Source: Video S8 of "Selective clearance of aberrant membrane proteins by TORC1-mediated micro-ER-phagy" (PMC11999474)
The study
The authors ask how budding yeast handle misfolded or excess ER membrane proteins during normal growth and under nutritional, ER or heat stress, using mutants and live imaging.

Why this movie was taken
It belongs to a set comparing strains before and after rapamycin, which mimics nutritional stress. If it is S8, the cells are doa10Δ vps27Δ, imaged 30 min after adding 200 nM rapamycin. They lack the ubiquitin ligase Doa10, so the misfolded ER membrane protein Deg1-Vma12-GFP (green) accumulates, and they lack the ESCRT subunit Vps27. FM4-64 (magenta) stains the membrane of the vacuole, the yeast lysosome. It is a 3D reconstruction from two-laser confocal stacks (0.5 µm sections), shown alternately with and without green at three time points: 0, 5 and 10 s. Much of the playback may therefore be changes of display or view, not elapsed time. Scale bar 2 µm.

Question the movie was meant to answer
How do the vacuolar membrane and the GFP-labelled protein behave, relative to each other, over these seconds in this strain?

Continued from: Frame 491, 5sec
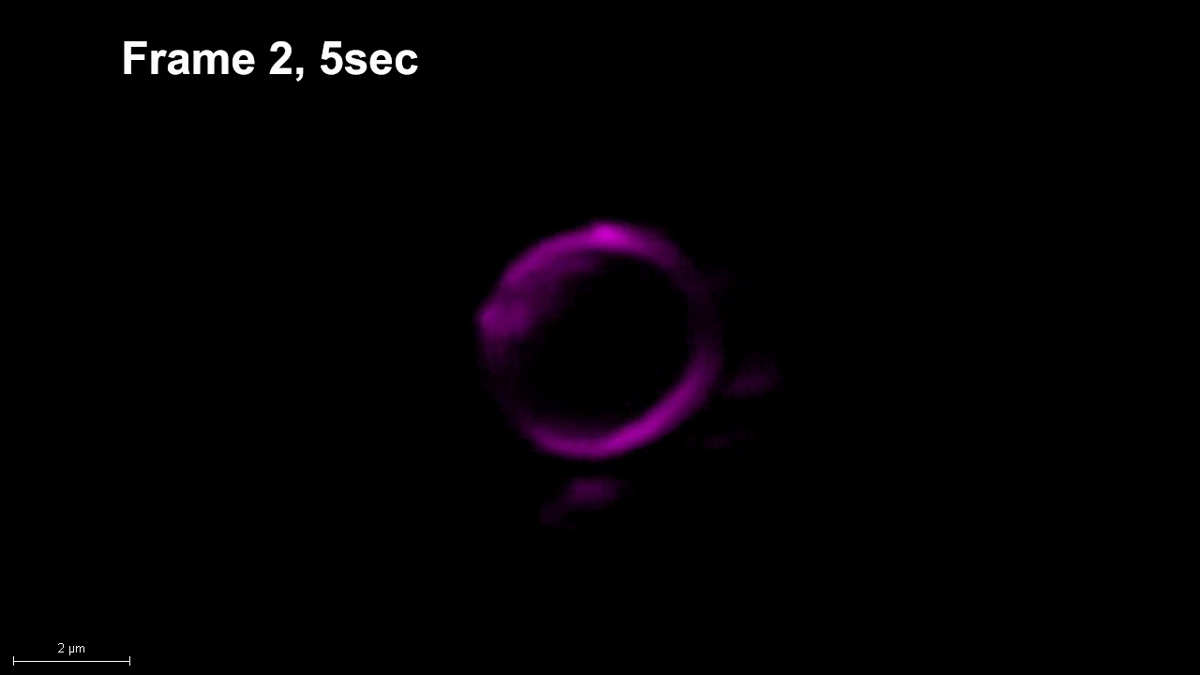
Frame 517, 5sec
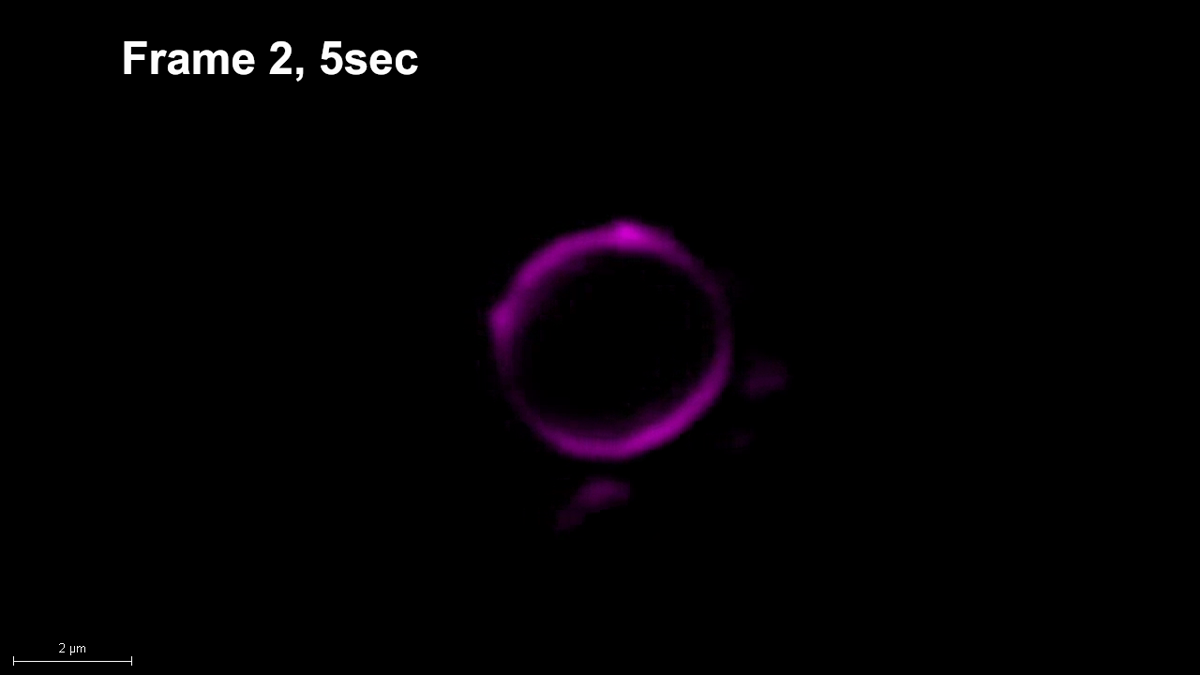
The vacuole is unchanged at 5 s; turning back almost face-on brings its membrane into a thin, nearly round ring. The FM4-64-stained sheet between the two rim spots shrinks smoothly and merges with the wall, leaving only a slight haze inside it. The same happened at 0 s, so this patch is most simply curved side wall with a ridge or attached endosome. A deep invagination should have stayed visible within the lumen, although a very shallow one could be hidden.

One rim spot narrows to a small outward bump and the other stays compact, fitting endosomes docked on the vacuole or membrane thickenings. The curved neighbouring body and the one beside the opposite wall are both separated from the vacuole by clear gaps.

So far, this vacuole shows no inward uptake across 5 s, even with rapamycin presumably present. That cannot be attributed to loss of Vps27 from one cell, and with GFP hidden, ER contact is still untested.

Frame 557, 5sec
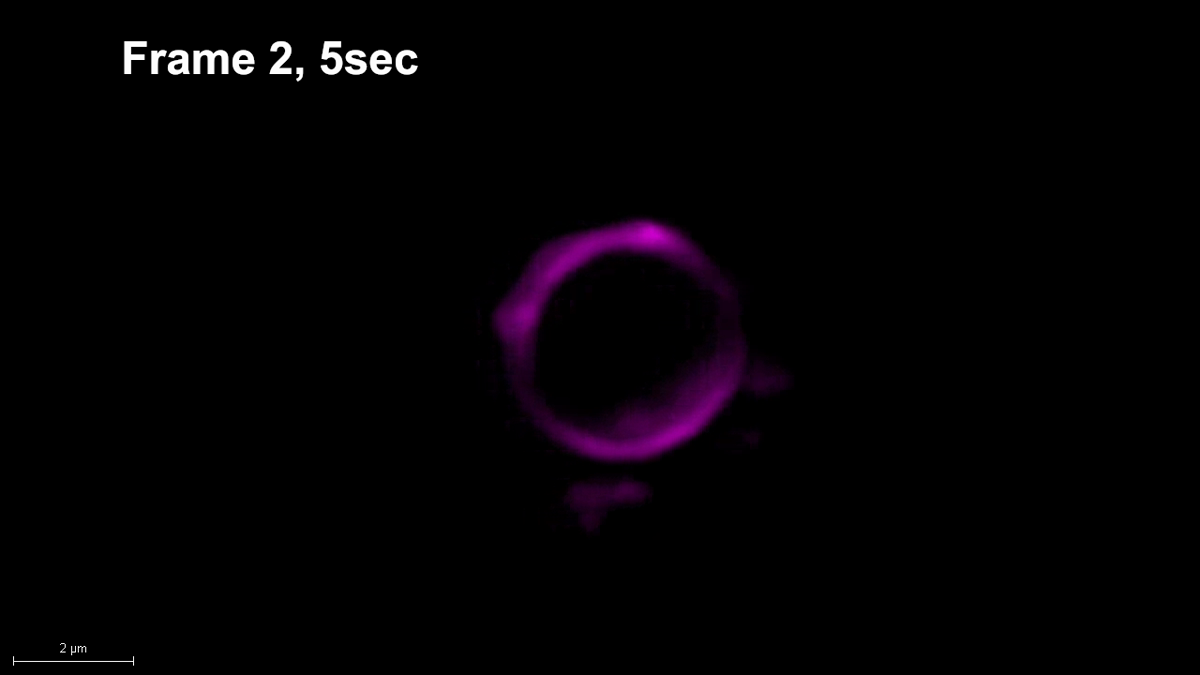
The vacuole is still at 5 s and its membrane is not remodelling; the reconstruction has passed face-on and is tilting the other way. The slight FM4-64 haze left inside the wall between the rim spots disappears, while a haze spreads smoothly inside the opposite wall, as it did at 0 s. That repeat fits two curved side walls at different depths and makes even a shallow indentation between the spots less likely.

One rim spot again broadens into an outward bump, but it lacks the bright compact focus it had at this angle at 0 s. The site persists, while its dense part has faded or spread.

The curved neighbouring body now looks like a short bar with a side branch, so it could be a branched compartment or touching endosomes. At the same angle at 0 s it was a thicker, two-lobed body with its outer lobe brightest, so it has probably rearranged during the 5 s step, as endosomes can. The body beside the opposite wall now meets the rim in projection, so its gap depends on viewing angle and a real contact cannot be excluded. GFP is still hidden.

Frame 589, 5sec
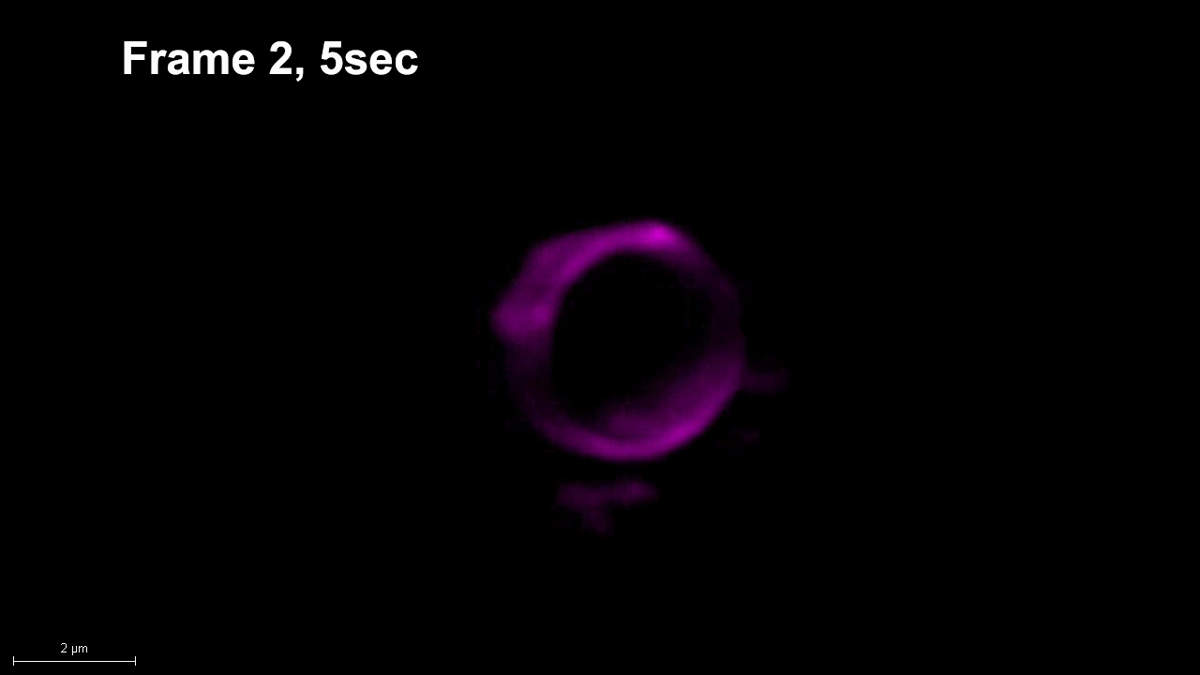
The vacuole is still at 5 s and not remodelling; further tilt separates membrane at different depths. One rim spot stretches into an outward bump that is now nearly even in brightness, with its inner end only slightly brighter, and the wall between the two spots widens with it. At the same tilt at 0 s the inner end was a sharp focus clearly brighter than the rest. A site extended in depth is still present, but its FM4-64-rich focus has weakened, more like a docked endosome than a fixed ridge. The other spot stays compact.

The haze inside the opposite wall persists, with a slightly denser inner edge. The same denser edge was present at this tilt at 0 s, so it is probably the far edge of the curved side wall rather than a fold that has just formed; no vesicle lies in the lumen. In the neighbouring body, the side branch shifts along the bar as the view turns, so the two parts lie at different depths, which fits a branched or clustered endosome. ER protein remains hidden.

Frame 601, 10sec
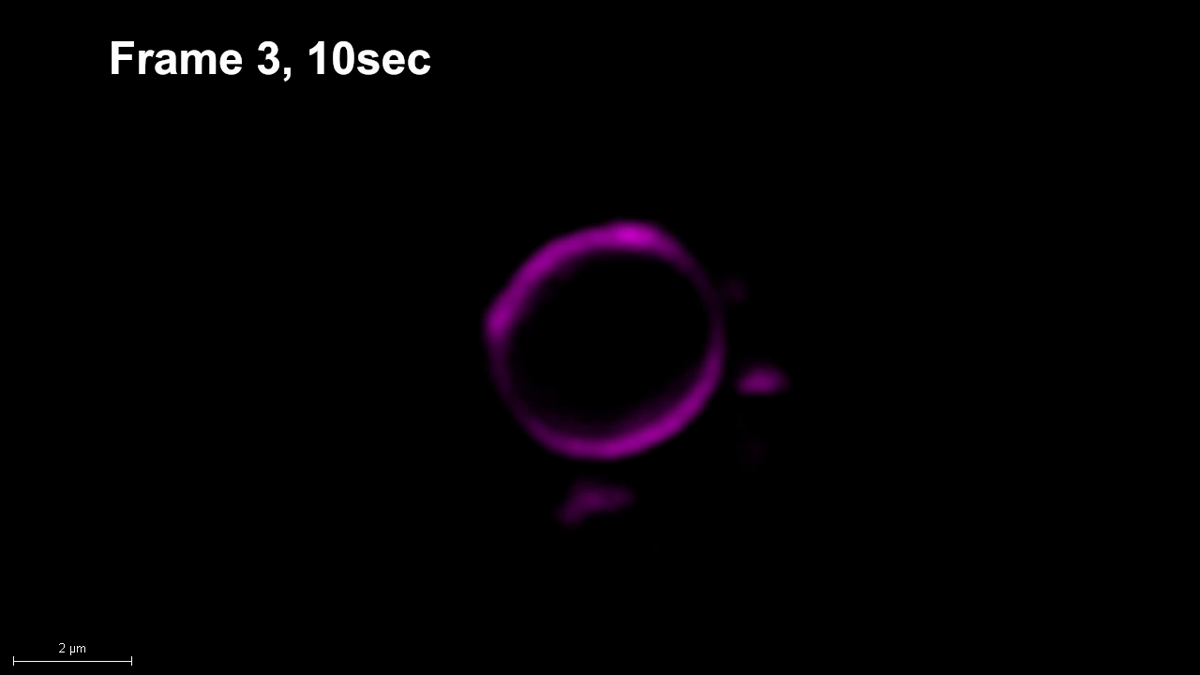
The vacuole has now come through a second real 5 s step, 10 s in all, without changing its overall form: the FM4-64-stained membrane is still a nearly round ring about 4 µm across, with no inward tube or internal vesicle. The thinner wall comes from the return to a nearly face-on view, which matches the opening views at 0 and 5 s. The soft haze inside the opposite wall was there in both, so it is most simply curved side wall.

The clearest change is outside the vacuole. The body beside the opposite wall has become compact and more than twice as bright since 5 s, while the ring's brightness hardly changed. An endosome may have moved into the imaged slab, become more compact or joined another; the faint body near it has almost disappeared, but fusion itself is not seen. A gap still separates it from the vacuole. The branched neighbour is shorter and wedge-shaped, and because the views match, this is probably real movement or rearrangement.

Of the two rim spots, one now hardly stands out from the wall beside it, and the other is broader and has shifted about 0.4 µm along the rim since 0 s. These sites persist but are not fixed, which fits docked endosomes better than permanent ridges. ER protein is still hidden.

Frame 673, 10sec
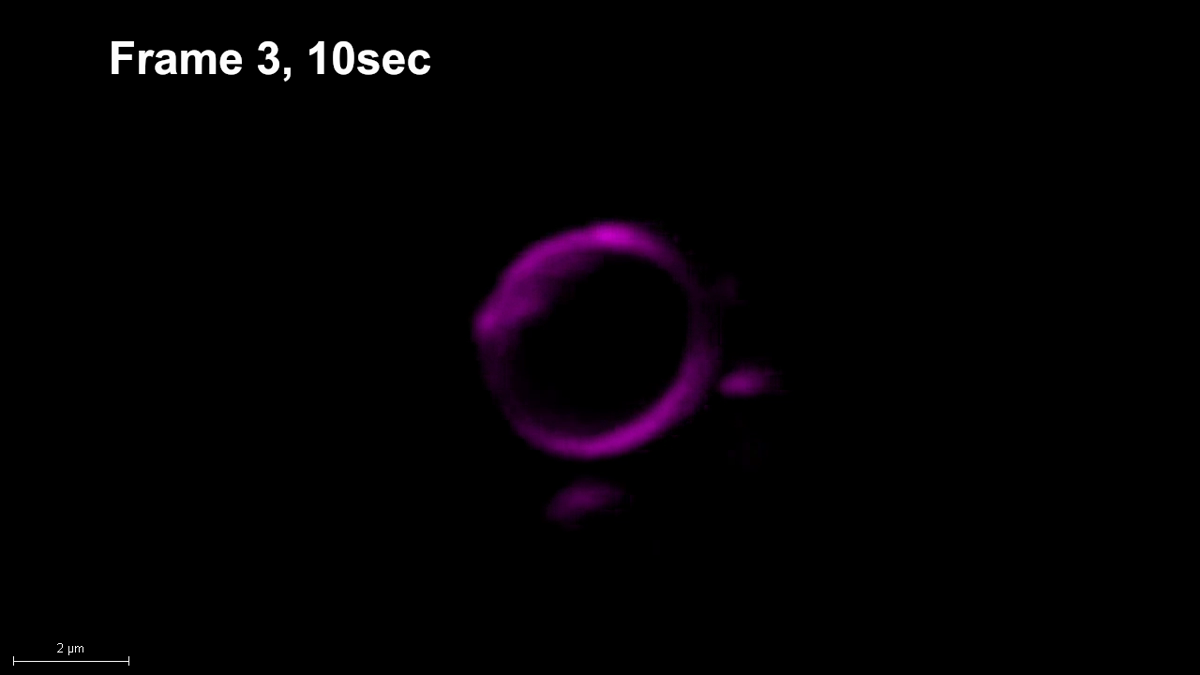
The vacuole is still at 10 s and not remodelling; its reconstruction is tilting again. The FM4-64-stained sheet between the two rim spots widens steadily inward from the wall, strongest beside one spot, for the third time in the same patch and direction of tilt. A sheet that returns at 0, 5 and 10 s is most simply curved side wall, with docked endosomes or dense membrane on it. A fold in the act of taking up cargo would be expected to deepen, close or pinch off, though a stable shallow indentation would also return.

The soft haze inside part of the opposite wall fades as the tilt changes, which favours curved wall over a fold there. The wedge-shaped neighbour smooths into a single elongated body with the clock stopped, so its outline depends on viewing angle; its difference from 5 s still stands, because it was also present between matching views. The compact, brightened body beside the opposite wall comes closer in projection, but a narrow gap remains. GFP is hidden, so ER contact is untested.

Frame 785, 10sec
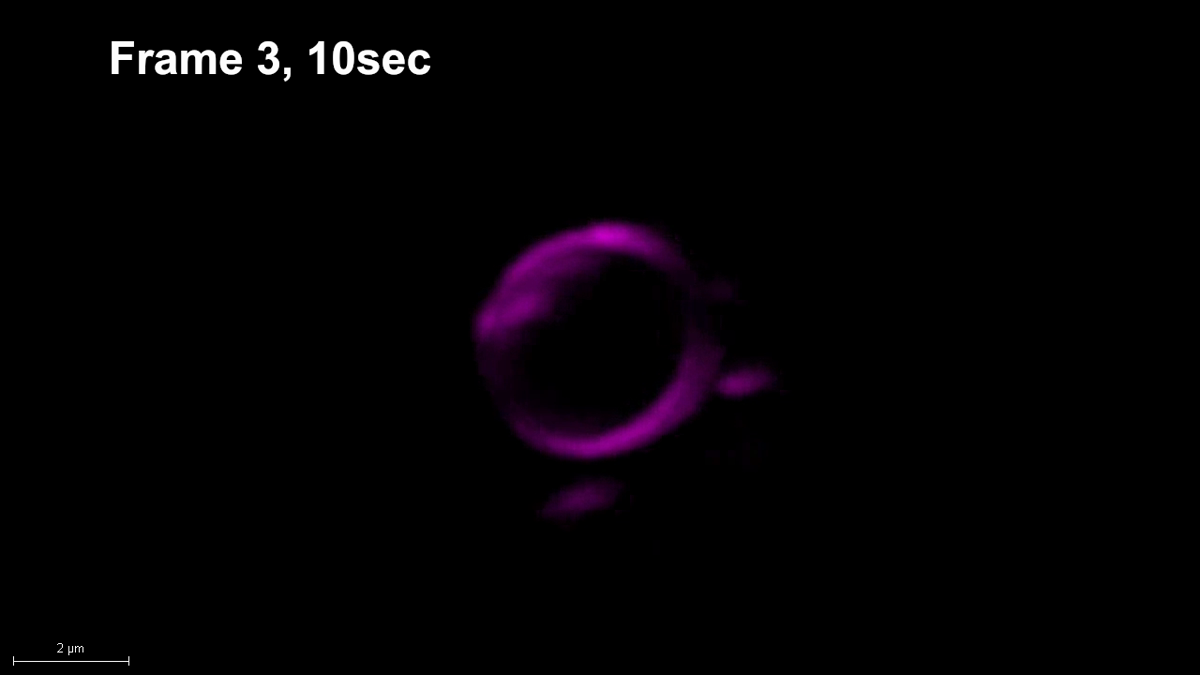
The vacuole is still at 10 s and not remodelling within this interval: its membrane is tilted to the steepest view and brought part of the way back. At full tilt a band again runs inward from one rim spot, with an arc beneath the other, and both then shorten. The band's dense part has changed place since 0 s. It was then a sharp focus at the rim; at 5 s the band was almost even; now its inner end is the brightest part and the band runs obliquely toward the other spot. FM4-64-rich membrane at this site has therefore shifted to another depth over 10 s, as a docked endosome could if it moved along the vacuole or a second one arrived. The band still lies on the tilted wall, with no tube into the lumen and nothing pinched off. Three time points cannot exclude slower uptake.

The brightened body beside the opposite wall touches the broadened wall in projection at full tilt, then regains a narrow gap, as at the earlier times, so it is probably a separate endosome or small vacuole lying close by. The elongated neighbour stays clear of the vacuole throughout. With GFP still hidden, ER protein cannot be placed at any of these sites.

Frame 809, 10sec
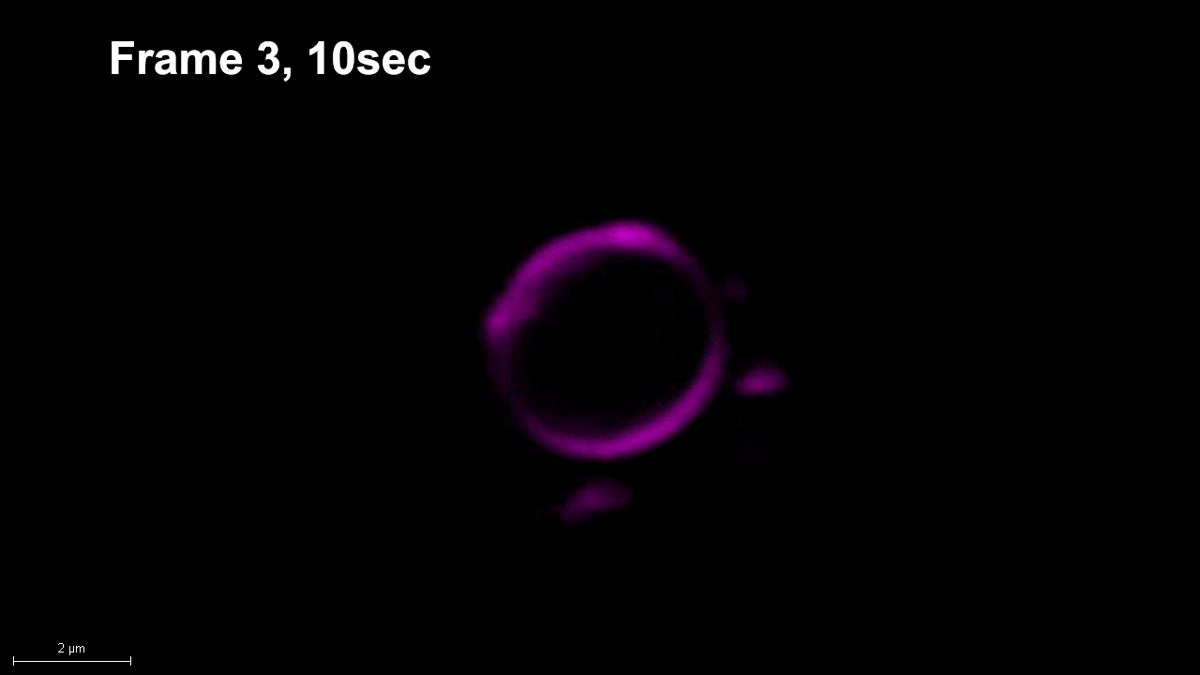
The vacuole is still at 10 s and not remodelling; as its reconstruction turns back toward face-on, the FM4-64-stained band near one rim spot shortens smoothly and merges with the wall. Only a small wedge of haze remains beneath that spot, and the arc near the other has joined the rim. The same withdrawal was seen at 0 and 5 s, so this is most simply dense membrane or a docked endosome on curved side wall. A deep invagination should have stayed inside the ring, though a shallow, stable one could be hidden in the wedge.

The body beside the opposite wall now has a clear gap, which favours a separate endosome or small vacuole, and it remains far brighter than at the same angle at 5 s, so its brightening is not an effect of the view. The elongated neighbour looks wedge-shaped again; at this angle at 5 s it was a curved body with a dimmer tail. That supports a real rearrangement of this endosome over the step. GFP is hidden, so ER contact remains untested.

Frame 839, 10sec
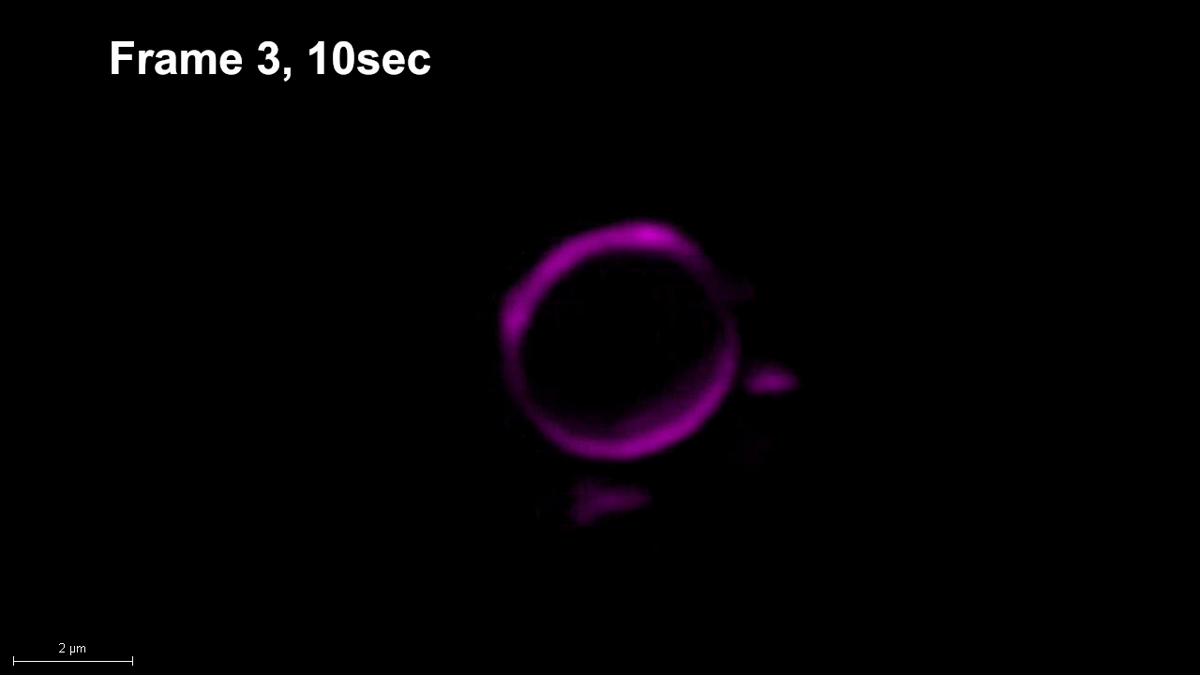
The vacuole is still at 10 s and not remodelling; its reconstruction has passed face-on and begun to tilt the other way. The wedge of FM4-64 haze beneath one rim spot shrinks steadily and is gone, so the shallow indentation I said could be hidden there is now unlikely. A haze widens gradually inside the opposite wall instead, as it did at 0 and 5 s, which fits curved side wall coming into view. The lumen holds no vesicle, and both rim sites stay on the membrane.

The wedge-shaped neighbour opens into a bar with a forked end. Its position and forked form recall the branched body seen on this side at 5 s, so it is probably the same branched or clustered endosome, but the side branch is shorter and the bar stouter at the same angle, which fits a compartment that is still rearranging. The body beside the opposite wall keeps a narrow gap and its raised brightness. GFP is hidden, so ER contact remains untested.

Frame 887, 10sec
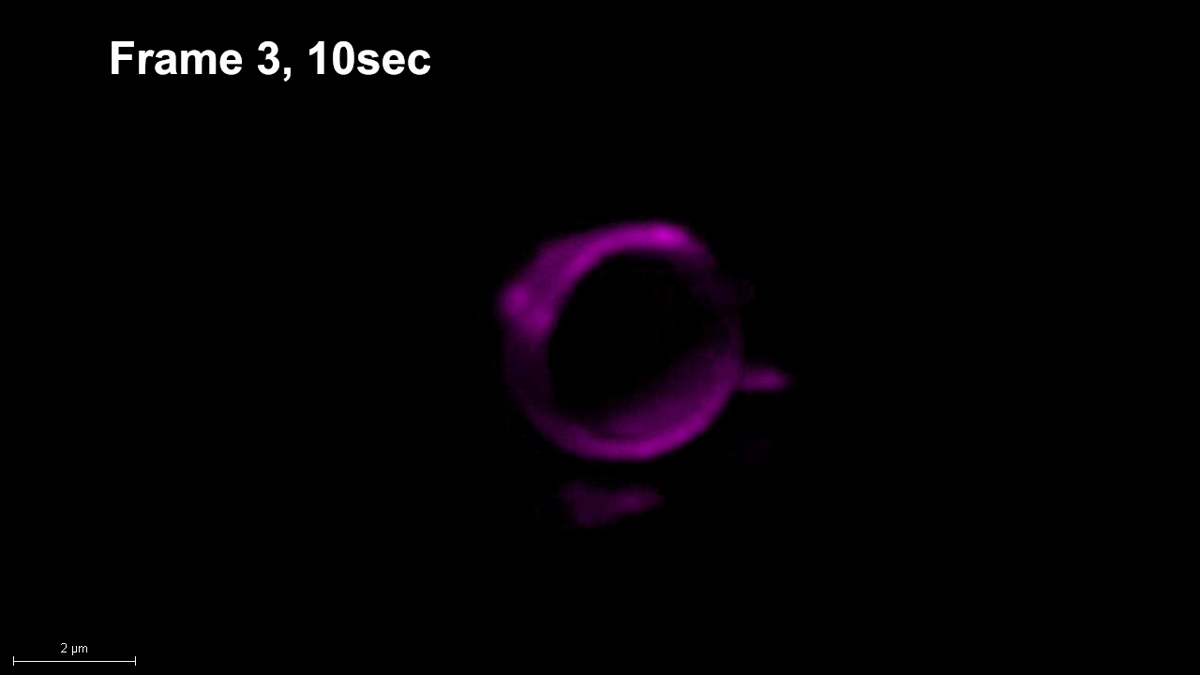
The vacuole is still at 10 s and not remodelling; further tilt spreads out membrane lying at different depths. The extended rim spot now resolves into two FM4-64-rich foci of similar brightness, one bulging outward and one at the inner edge of the widened wall, roughly half a micrometre apart in this view. At the same tilt there was one dominant inner focus at 0 s and only a weak one at 5 s. Together with the inner bright end seen at the opposite tilt, this means a second focus has appeared at another depth while the first is weaker than at 0 s. A second docked endosome, or one that moved or divided, would explain it best. Both foci lie within the wall rather than entering the lumen.

The haze inside the opposite wall broadens steadily with tilt, as curved side wall should, and no vesicle appears. The bright body beside that wall moves up to the rim and touches it in projection, as at 5 s, so a real contact remains unresolved. The forked neighbour lengthens but stays apart. GFP is hidden, so ER contact is untested.

